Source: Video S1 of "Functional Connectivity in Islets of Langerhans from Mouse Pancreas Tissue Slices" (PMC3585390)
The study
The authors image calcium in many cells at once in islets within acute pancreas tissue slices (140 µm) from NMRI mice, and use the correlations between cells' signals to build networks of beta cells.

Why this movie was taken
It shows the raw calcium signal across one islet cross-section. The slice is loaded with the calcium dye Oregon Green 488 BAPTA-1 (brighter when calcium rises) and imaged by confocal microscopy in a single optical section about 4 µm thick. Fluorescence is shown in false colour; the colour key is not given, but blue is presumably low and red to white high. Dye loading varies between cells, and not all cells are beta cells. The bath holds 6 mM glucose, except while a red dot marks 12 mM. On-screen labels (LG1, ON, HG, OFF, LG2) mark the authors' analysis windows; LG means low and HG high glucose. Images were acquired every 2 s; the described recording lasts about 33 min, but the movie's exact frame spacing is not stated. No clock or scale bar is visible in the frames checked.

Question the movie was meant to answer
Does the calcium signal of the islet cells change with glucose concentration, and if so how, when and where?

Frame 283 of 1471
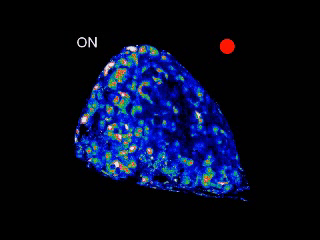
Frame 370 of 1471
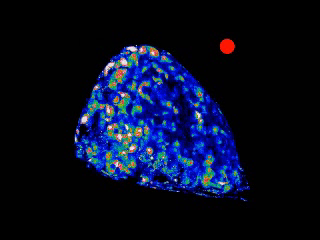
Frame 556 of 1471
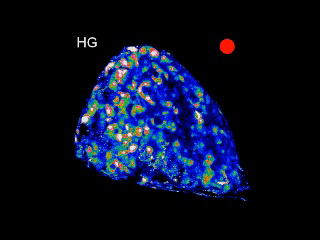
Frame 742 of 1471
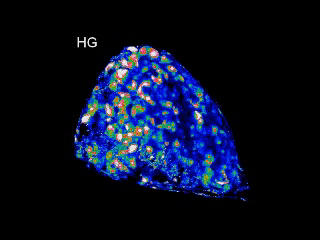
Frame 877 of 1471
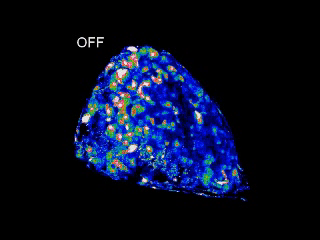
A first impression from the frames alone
One region leads the first pulse, the switch-on and the beat, and keeps leading after glucose is lowered. Seen (notes): the lower flank and tapered end lead at 265-307. The lower flank then leads each beat, with core and apex 2 to 3 frames later, including after the stimulus ends near 565. Known: connexin 36 coupling supports calcium waves across islets. Inference: a leader that persists when the glucose change reverses points to lasting differences in excitability or coupling rather than to where glucose arrives first. Line scanning could add to the top-to-bottom lag, but the two lower regions lie at similar height and still differ.

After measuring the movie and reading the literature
One islet flank leads nearly every calcium beat
In this one mouse islet, cells on the lower flank rise a few seconds before the core in almost every measurable calcium beat until beating stops after glucose is lowered, a stable wave origin of a kind already described in the same preparation; the region does not clearly lead the first pulse.

The islet beats because beta cells, joined by gap junctions, pass excitation to one another. The first reader proposed that one region, the lower flank with the tapered end, leads the first pulse, the switch-on and every beat, and still leads after glucose is lowered.

What fails comes first. The earliest transient, near frame 220, starts in the core and barely shows in the flank or tapered end; at frame 265 the tapered end is one sample ahead, but the flank stays within noise. At switch-on the lower regions rise first, by 10-30 s over the apex, yet the link to beat order has p of 0.05-0.08 once spatial smoothness is respected and vanishes when height is removed. Switching off does not follow beat order. A full 2 s line-scan correction, in the unfavourable direction, makes the tapered lead borderline (26/39 beats) and removes the apex delay. The real scan direction is unknown.

What stands is narrower. Without filtering, the flank rises before the core in 32 of 33 usable beats, 31 of 33 after the worst line correction, and in 11 of 11 (10 of 11) late beats, well after the change back to 6 mM. Six further beats were too noisy in the flank. Among four regions the flank is first in 28 of 33 beats, the tapered end in 5, core and apex never. Three intensity read-outs agree, cells at one height still differ, and lag maps early and late match (rho 0.89).

The best explanation is a repeated wave with a stable origin near that flank. Its cause is untested: nothing here measures excitability, coupling or local glucose. An origin outside the optical section fits as well. Beating after the dot disappears is largely delayed washout; the authors infer that glucose starts to fall near 900 s, and the order holds after that. The tendency of early-on regions to go off late argues mildly against simple glucose delivery.

The source paper infers waves from distance-dependent correlation and plots one two-cell delay, but in all its figures I found no map of origin or direction. The sister paper reports waves in roughly the same direction over and over; later work finds wave patterns relatively stable in 12 mM glucose, whereas a 3D study finds the axis changing in over half of islets. This is therefore one new example, in one islet, of known behaviour, and only the beat part of the first reader's claim is secure.

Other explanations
1. Line-scan delay. For: lag follows height; full 2 s correction removes the apex delay and makes the tapered lead borderline. Against: flank lead stays 31/33; cells at one height differ; Fig 1A is flipped relative to the movie, so the correction may have the other sign. Sole cause of the flank lead 0.03; of much of the remaining gradient 0.25.
2. Lasting glucose gradient in the bath. For: switch-on shares the gradient. Against: order unchanged late after removal and on/off inverted. Cause of beat order 0.12; contributes to switch-on 0.4.
3. Wave origin outside the optical plane, the flank merely being cut first. Fits everything seen: 0.3, overlapping the main explanation.
4. Colour map, saturation, drift or aliasing. Against: three read-outs, saturated pixels excluded, no drift, period agrees with Fig 1C. 0.02.
5. Random leader from beat to beat. Excluded at region level: 28/33 flank, 5/33 tapered, 0 core, 0 apex.

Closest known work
Nearest: PMC3554663 (opened), same laboratory and preparation: waves spread 'in roughly the same direction over and over again', median delay mapped over 6 beats, about 80 um/s; no spatial pattern of activation or deactivation. Differs: high-speed plateau imaging, waves not reported as followed through glucose removal in the passages read.
PMC10027448 (opened): slices; activation patterns relatively stable over prolonged periods in 12 mM; some initiator/first-responder overlap only at the lower glucose. Essentially the same beat claim in more islets.
PMC11820133 (opened): leaders at the periphery, but the wave axis changes substantially in 57% of 25 islets; 3D.
PMC9506623 (opened): first responders distinct from leaders, though also early in phase.
PMC12709238 (opened): spatially bound heterogeneity; first responders peripheral in mouse.
Left as new: one islet in which the flank lead is counted for tens of beats through the washout of glucose.

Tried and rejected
Leading of the first pulse by the flank: rejected. Tapered end as a secure leader: downgraded after line correction. Apex delay: uncorrected only. Naive on-lag p of 7e-10 replaced by a smooth-random-map test. Odd/even sample split discarded as not independent. Single-cell analysis: only 40 of 102 masks passed limits, 2 of them in the flank, so regions and tiles carry the result. Deactivation as continuation of beat order: rejected.

